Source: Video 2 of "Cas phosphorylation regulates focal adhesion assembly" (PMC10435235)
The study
The authors tag the adaptor protein Cas (p130Cas/BCAR1), a substrate of Src-family kinases, and film it together with other adhesion proteins in living cells, to test what Cas signalling does in the assembly of integrin-based adhesions to the extracellular matrix.

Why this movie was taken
It is part of the basic description of Cas and vinculin dynamics, and shows a migrating cell; a companion movie shows a cell attaching and spreading. The cell is an MCF10A human mammary epithelial cell, with no drug or knockdown mentioned. Magenta is Cas tagged with mScarlet at its own gene; green is YFP-vinculin, a focal adhesion protein, expressed at near-endogenous level; overlap appears white. Single panel, two-colour TIRF microscopy, which shows only fluorescence close to the glass. According to the methods, spontaneous lamellipodia were filmed about 24 h after plating, for about 30 min. Frames are 15 s apart; no clock is printed. Slight image drift was corrected by software. Scale bar 10 µm.

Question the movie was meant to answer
Where and when do Cas and vinculin form clusters, relative to each other, as a migrating cell extends lamellipodia?

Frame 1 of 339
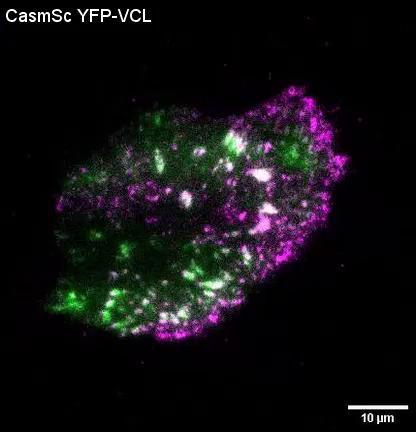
This mammary epithelial cell grips the matrix through integrins, whose tails gather adaptor proteins into clusters at the basal membrane, the only layer TIRF shows. Vinculin binds talin and actin, so it marks adhesions coupled to the cytoskeleton and, in other cells, reinforced by tension. Cas is mainly a scaffold that Src-family kinases phosphorylate; its phosphotyrosines recruit Crk and, through it, activators of Rac and Rap1, which drive lamellipodia and adhesion maturation (PMC8266394). The two are not independent: in fibroblasts Cas binds vinculin directly, and that link lets stretch promote Cas phosphorylation (PMC3901934). The movie asks whether Cas gathers before, with or after vinculin as the edge advances.

The cell already looks polarised. Cas clusters line one broad, convex margin in a nearly continuous band a few micrometres deep, with little vinculin among them, and that side is probably the leading edge. Several micrometres inward, larger patches hold both proteins, as expected of more mature adhesions, while at the opposite end some clusters are vinculin-rich with little Cas. This arrangement would fit Cas arriving first and vinculin joining as the edge moves past, but a single frame cannot give order: the rim could instead be a separate Cas pool that never matures. The diffuse vinculin haze near the front is probably cytosolic protein close to the glass.

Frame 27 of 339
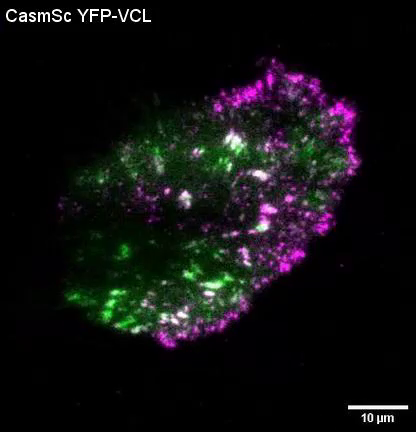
The cell is migrating with its Cas-rich side in front, confirming the guess about polarity. Each 15 s exposure is held for about four frames, so only about 1.5 min have passed. In that time the lamellipodium gains roughly 4 µm along its upper part, near 3 µm/min, while the opposite corner withdraws about 2 to 3 µm and its vinculin patch shrinks.

The Cas band keeps pace with the edge. Former rim positions now lie inside the cell and have lost much of their bright Cas, so clusters are probably forming at the front and dispersing or maturing behind. Faint mixed Cas-vinculin puncta now occupy some of this ground, favouring Cas first, although no single cluster has been followed through that switch. The vinculin haze behind the front has become grainier, so part of it may be small adhesions rather than just cytosol.

Large inner adhesions stay fixed to the matrix as the edge moves on. Two neighbours exchange character: within about 30 s one loses more than half its vinculin while keeping its Cas, and the other becomes richer in vinculin relative to Cas, so composition does not simply track age.

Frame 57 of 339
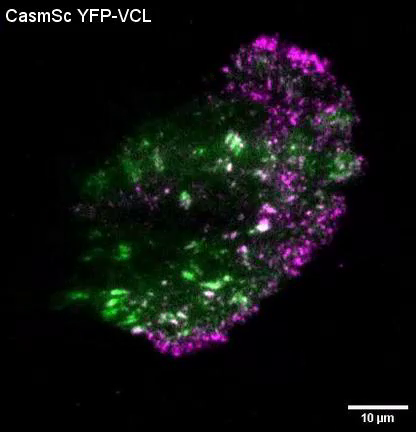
The lamellipodium now protrudes unevenly, and Cas is densest where it advances. The upper lobe gains about 3 to 4 µm in roughly 1.75 min, with fresh Cas clusters at its new margin; part of its old Cas band is left behind, thinning with no obvious vinculin gain. Some Cas clusters therefore probably disperse without maturing. The lower margins, also Cas-rimmed, advance 1 to 2 µm.

The flank next to the upper lobe hardly advances. Its Cas rim fragments and dims, while mixed Cas-vinculin signal reaches almost to the edge. That regional order again favours Cas before vinculin. In other cells, adhesions mature when protrusion pauses and actomyosin pulls on them, which may be happening here, though vinculin-rich cytosol moving nearer the glass could contribute.

Farther in, one mixed adhesion loses about half of both proteins as its neighbours persist, so adhesions turn over individually. Cas-to-vinculin balance fluctuates in some inner adhesions, so the earlier exchange between neighbours is weak evidence about age. Rear vinculin adhesions hold, so the cell is mainly extending its front.

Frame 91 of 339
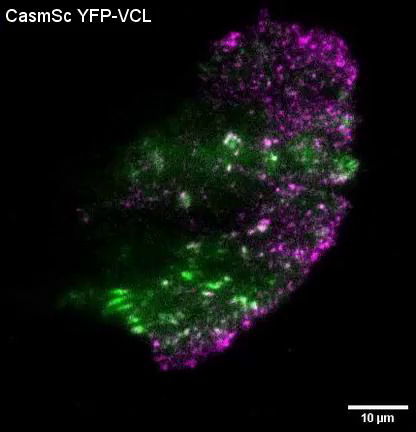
The cell keeps widening its front: over about 2 min the upper lobe gains up to roughly 3.5 µm along its outer side, and the lower margins advance by about 1.5 to 2 µm. Cas stays concentrated at the moving margins, while the lobe behind fills with small Cas puncta and little vinculin. Near the lower corner, faint mixed Cas-vinculin signal now occupies ground that was a Cas-rich rim, the clearest local support so far for Cas preceding vinculin.

The stalled bulge below the upper lobe turns vinculin-rich as its Cas rim thins, and its edge slips back almost 1 µm. Slower protrusion probably allows vinculin to accumulate, although the broad patch could partly be cytosol nearer the glass.

The upper rear now loses about a third of its vinculin signal and withdraws, while the lower rear keeps its elongated adhesions, so release is selective. A bright inner adhesion loses vinculin relative to Cas as it fades, suggesting that disassembly need not remove Cas first. Bleaching may contribute to overall dimming.

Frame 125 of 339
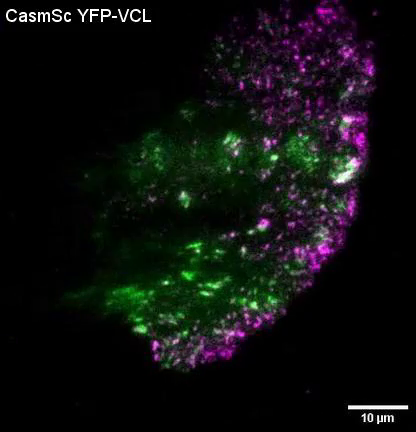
The upper lobe keeps protruding, advancing about 3 µm along its outer side in 2 min and extending beyond the field at its tip. Its continuous Cas rim breaks into scattered puncta that mostly still lack vinculin, so fast advance apparently leaves many Cas clusters unmatured.

The stalled bulge matures and then resumes protrusion, gaining about 1 µm while the flanks on both sides of it gain about 2 µm. Its vinculin patch condenses into a compact, persistent adhesion that gains both Cas and vinculin, so much of the edge patch was adhesion rather than cytosol. Fresh Cas then gathers along the neighbouring margin, slightly ahead of it. Cas can therefore enrich in adhesions already rich in vinculin, meaning Cas-first assembly need not exclude later Cas recruitment.

The lower tip advances little while its Cas-rich rim brightens for about a minute and then turns mixed, again supporting Cas before vinculin at new edges. Several inner adhesions become more vinculin-rich, probably because Cas leaves, although mScarlet bleaching could contribute. At the lower rear, vinculin signal falls by about a third and the attached margin draws in by 1 to 2 µm, so adhesions there are releasing or lifting from the glass.

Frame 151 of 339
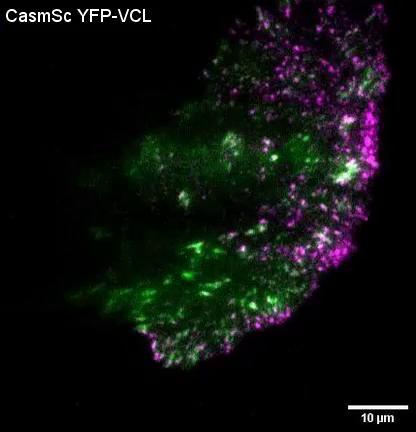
The formerly stalled bulge fully resumes protrusion, advancing roughly 2 µm in 1.5 min. Within about the first 30 to 45 s, Cas assembles a dense, vinculin-poor band along its margin, which then moves outward with the edge. The bright mixed adhesion stays almost fixed and is left behind the rim, as expected if its integrins remain anchored to matrix. The new Cas band therefore forms separately at the edge, rather than by the old adhesion moving forward.

The upper lobe's outer corner does the next step: its Cas rim thins while elongated mixed and vinculin-rich streaks appear just behind the margin. Some of its Cas-rich ground therefore gains vinculin after a delay, softening the earlier view that fast advance leaves clusters unmatured. The lower tip now stalls or slips back slightly, losing most of its Cas rim as mixed streaks reach the edge, probably as actomyosin tension aligns them.

Rear vinculin adhesions fade and fragment, suggesting gradual release, although bleaching or membrane lifting could contribute.

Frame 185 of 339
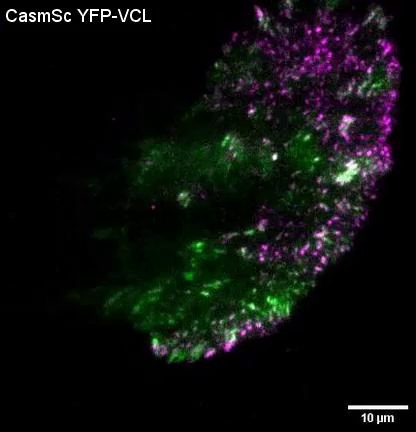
The cell carries its Cas-rich front forward another 2 µm or so in about 2 min along the resumed bulge. The Cas band stays dense for most of that advance, then thins and breaks up. Mixed signal now bridges the gap between the big anchored adhesion and the margin, so vinculin seems to join ground the rim has just crossed, while the region above it remains largely Cas-only.

The lower flank shows the order more clearly. Its dense Cas patch disperses into puncta as the edge stalls and slips back slightly, and farther toward the lower tip vinculin-rich streaks reach the margin where a Cas rim lay. At the tip, vinculin-rich adhesions thicken as the edge slips back almost 1 µm, consistent with tension-driven maturation.

Deep in the upper lobe, vinculin-poor Cas puncta become about half again as bright over the last minute. Cas clustering is thus not confined to the advancing edge, unless the membrane there simply settled closer to the glass. Rear vinculin keeps fading, and the attached margin at both rear corners draws in by roughly 2 µm, so the cell is giving up contact behind while it advances.

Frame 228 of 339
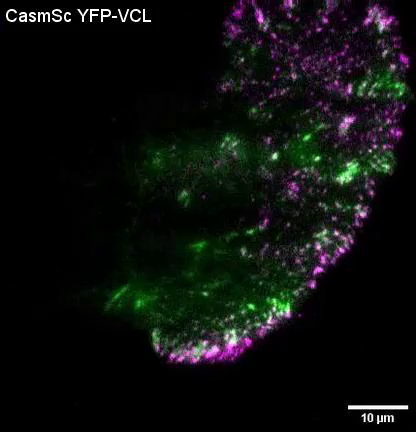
The resumed bulge now shows the Cas-to-vinculin order at one spot. As its edge gains about 0.5 to 1 µm over 2.5 min, Cas is dense at the lower corner for about the first minute, then falls by nearly half over the next minute or so while vinculin there rises by more than half and mixed, vinculin-rich clusters take over that margin. The big anchored adhesion stays behind and itself loses much of its Cas while keeping most of its vinculin, so vinculin is probably recruited locally as protrusion slows. Vinculin-rich streaks likewise reach the edge higher up, where a Cas rim lay.

The slipping lower tip restarts: Cas rebuilds a dense band in the second half of the interval, and the edge advances roughly 1.5 µm ahead of its mixed adhesions. The rearward side of the upper lobe also pushes out a Cas-rich margin late, while the flank below it withdraws.

Cas puncta deep in that lobe disperse without clear vinculin gain; bright new Cas elsewhere argues against bleaching alone. At the lower rear, a few vinculin streaks sharpen as others vanish, so release there is uneven.

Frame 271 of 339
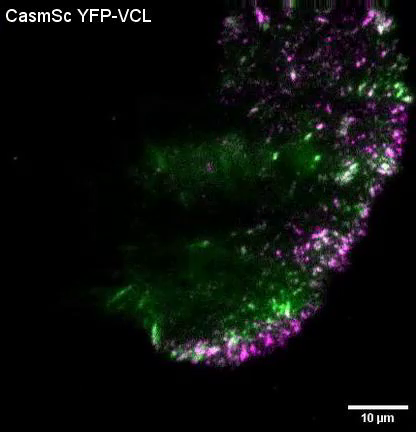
The cell spreads its protrusive activity along the lower flank, where Cas assembles a new rim ahead of vinculin. At first a vinculin-rich adhesion sits almost at the margin. About a minute in, a dense, vinculin-poor Cas band builds beyond it, joining the tip's band as the edge gains roughly 2.5 µm in 2.5 min. The adhesion hardly moves, so, as at the bulge, the band is newly recruited Cas, probably on fresh integrin contacts.

The flank just above assembles its Cas band slightly earlier, within about 45 s, and advances 1.5 to 2.5 µm; mixed clusters lie behind it by the end. The two regions are therefore controlled locally rather than by one cell-wide pulse. The bulge also rebuilds a Cas-rich margin late, so its vinculin-rich state was a pause. The vinculin-rich cluster just behind that margin about doubles its Cas while vinculin rises by a third, and the older anchored adhesion also shifts toward Cas: Cas can re-enter contacts that already hold vinculin.

In the upper lobe, a diffuse vinculin patch resolves into separate streaks reaching the edge. At the lower rear corner, a mixed cluster becomes a vinculin-rich streak, perhaps under tension, while neighbouring rear adhesions fade.

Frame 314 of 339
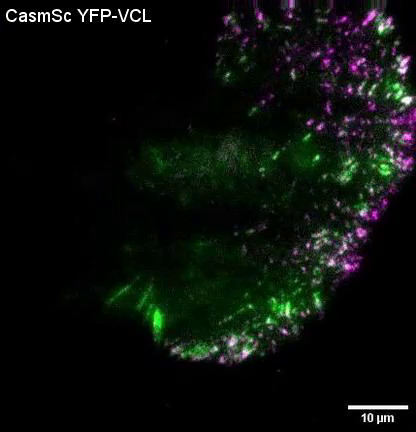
The bulge repeats its cycle, and here the switch is mainly a loss of Cas. The mixed cluster just behind its margin stays fixed and turns vinculin-rich within about 1 to 1.5 min because its Cas falls by nearly half, far faster than overall dimming; its vinculin hardly brightens, though the vinculin footprint spreads. Meanwhile the edge gains at least 2 µm, with Cas-rich clusters on the new rim, and part of it leaves the field. The integrin contact therefore probably persists while Cas departs. The older adhesion behind reverses its shift toward Cas, then fades, so composition keeps fluctuating.

The flank below advances similarly behind a Cas-rich margin with mixed clusters inside it. The lower tip and adjoining flank instead stall: their dense Cas band lasts about 1 min, then disperses over the remaining 1.5 min. Mixed and vinculin-rich clusters remain, but much of the Cas leaves without clear replacement.

At the lower rear corner, one vinculin adhesion enlarges by more than half and brightens over the interval as it loses Cas, sliding about 2 µm inward as both its ends move, while neighbouring streaks lengthen. Rising actomyosin tension could explain both, so these adhesions are remodelling rather than simply fading.

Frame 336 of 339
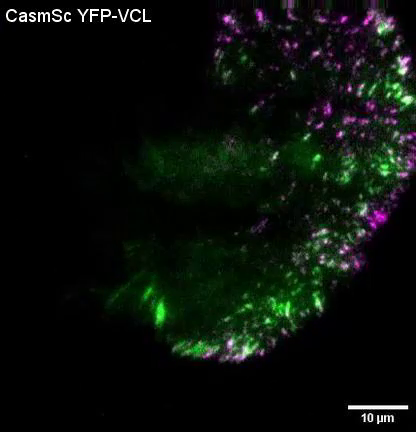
The cell keeps protrusion local to the end. On the flank below the bulge, Cas condenses into a bright, vinculin-poor patch as the edge gains about 1 µm in 1.25 min, while the mixed cluster just behind stays fixed. Farther down, an equally Cas-rich patch disperses, leaving mixed clusters inside it. The part of the bulge's Cas band still in view peaks early, then thins with only modest vinculin gain; much of that front now lies beyond the field. Cas-first clusters therefore gain vinculin only sometimes, perhaps where contacts persist long enough to bear load. Several micrometres behind the bulge's margin, vinculin-poor Cas clusters appear within about 30 s, so Cas also gathers away from the edge.

At the lower rear corner, the bright vinculin adhesion slides another 1 to 1.5 µm inward without brightening further, and its neighbour shortens and brightens, while the outermost streak fades. Actomyosin is probably dragging these Cas-poor adhesions as the corner retracts.

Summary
This epithelial cell moves by building integrin contacts at its front, remodelling them and releasing its rear. Cas, a scaffold that other work links through Crk to Rac-driven protrusion (PMC8266394), lines advancing margins; vinculin, which couples adhesions to actin, gathers mostly behind. Each 15 s exposure is held for about four frames, so the whole movie covers about 20 min. The upper lobe extends about 10 µm by about 5 min (frame 91), roughly 2 µm/min, while the rear loses vinculin and draws in, first at its upper and then at its lower corner. The bulge stalls and becomes vinculin-rich, then resumes by about 9 min (frame 151) with a new Cas band ahead of its fixed adhesion. Margins then stall and restart independently: the lower flank rebuilds its Cas rim by about 16 min (frame 271) and largely loses it by about 19.5 min (frame 336). Many Cas clusters disperse; others are replaced by mixed or vinculin-rich ones. At the lower rear corner, a vinculin adhesion enlarges, loses Cas and slides inward over the last 4 min.

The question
Cas clusters form first, at the protruding margin, and vinculin usually appears later and slightly inward, often as the edge slows or moves on. On ground the cell newly covers, Cas on average peaks about 1 min after the edge arrives and then falls by 40%, while vinculin keeps rising for about 5 min. Spot by spot, the Cas peak precedes the vinculin peak in about three quarters of places, typically by 1 to 2 min, and follows it in fewer than one in ten; the cell's interior shows no such bias. Frames 185–228 show a Cas-dense margin at the bulge losing Cas and gaining vinculin. Later (frames 228–314) a fixed cluster there regains Cas and loses it again with vinculin nearly steady, so Cas also comes and goes in established contacts. More than half of the places with bright Cas or vinculin on new ground never gain comparably bright vinculin, though faint early vinculin could be missed. The order does not show that Cas causes protrusion or vinculin recruitment.

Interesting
1. Rear adhesions are vinculin-rich and Cas-poor, and one brightens while sliding about 3.5 µm inward (frames 271–336). In these cells, Cas is known to be less phosphorylated toward the rear (PMC5092051). Cas may leave adhesions under sustained tension. The pattern is clear and already present in frame 1, so bleaching does not create it; the cause is a guess. Acutely inhibiting myosin II while filming both proteins would test it.

2. Many Cas clusters disperse without visible vinculin gain, especially in the upper lobe, and some form several micrometres behind the edge. Cas may mark trial contacts, of which only some become load-bearing. I am moderately sure of the dispersal and unsure of the meaning. Tracking single clusters with active-integrin, talin or paxillin markers, on different matrix densities, would test it.

3. Neighbouring margins cycle separately, and a stalled bulge restarts with a fresh Cas band beside an old adhesion that itself regains Cas (frames 91–151). Local Cas signalling may reset protrusion. The cycles are clear, but causality is open: Cas may simply follow the edge. Edge-velocity cross-correlation with Cas and a Rac sensor, plus local optogenetic Src or Rac activation, could separate these.

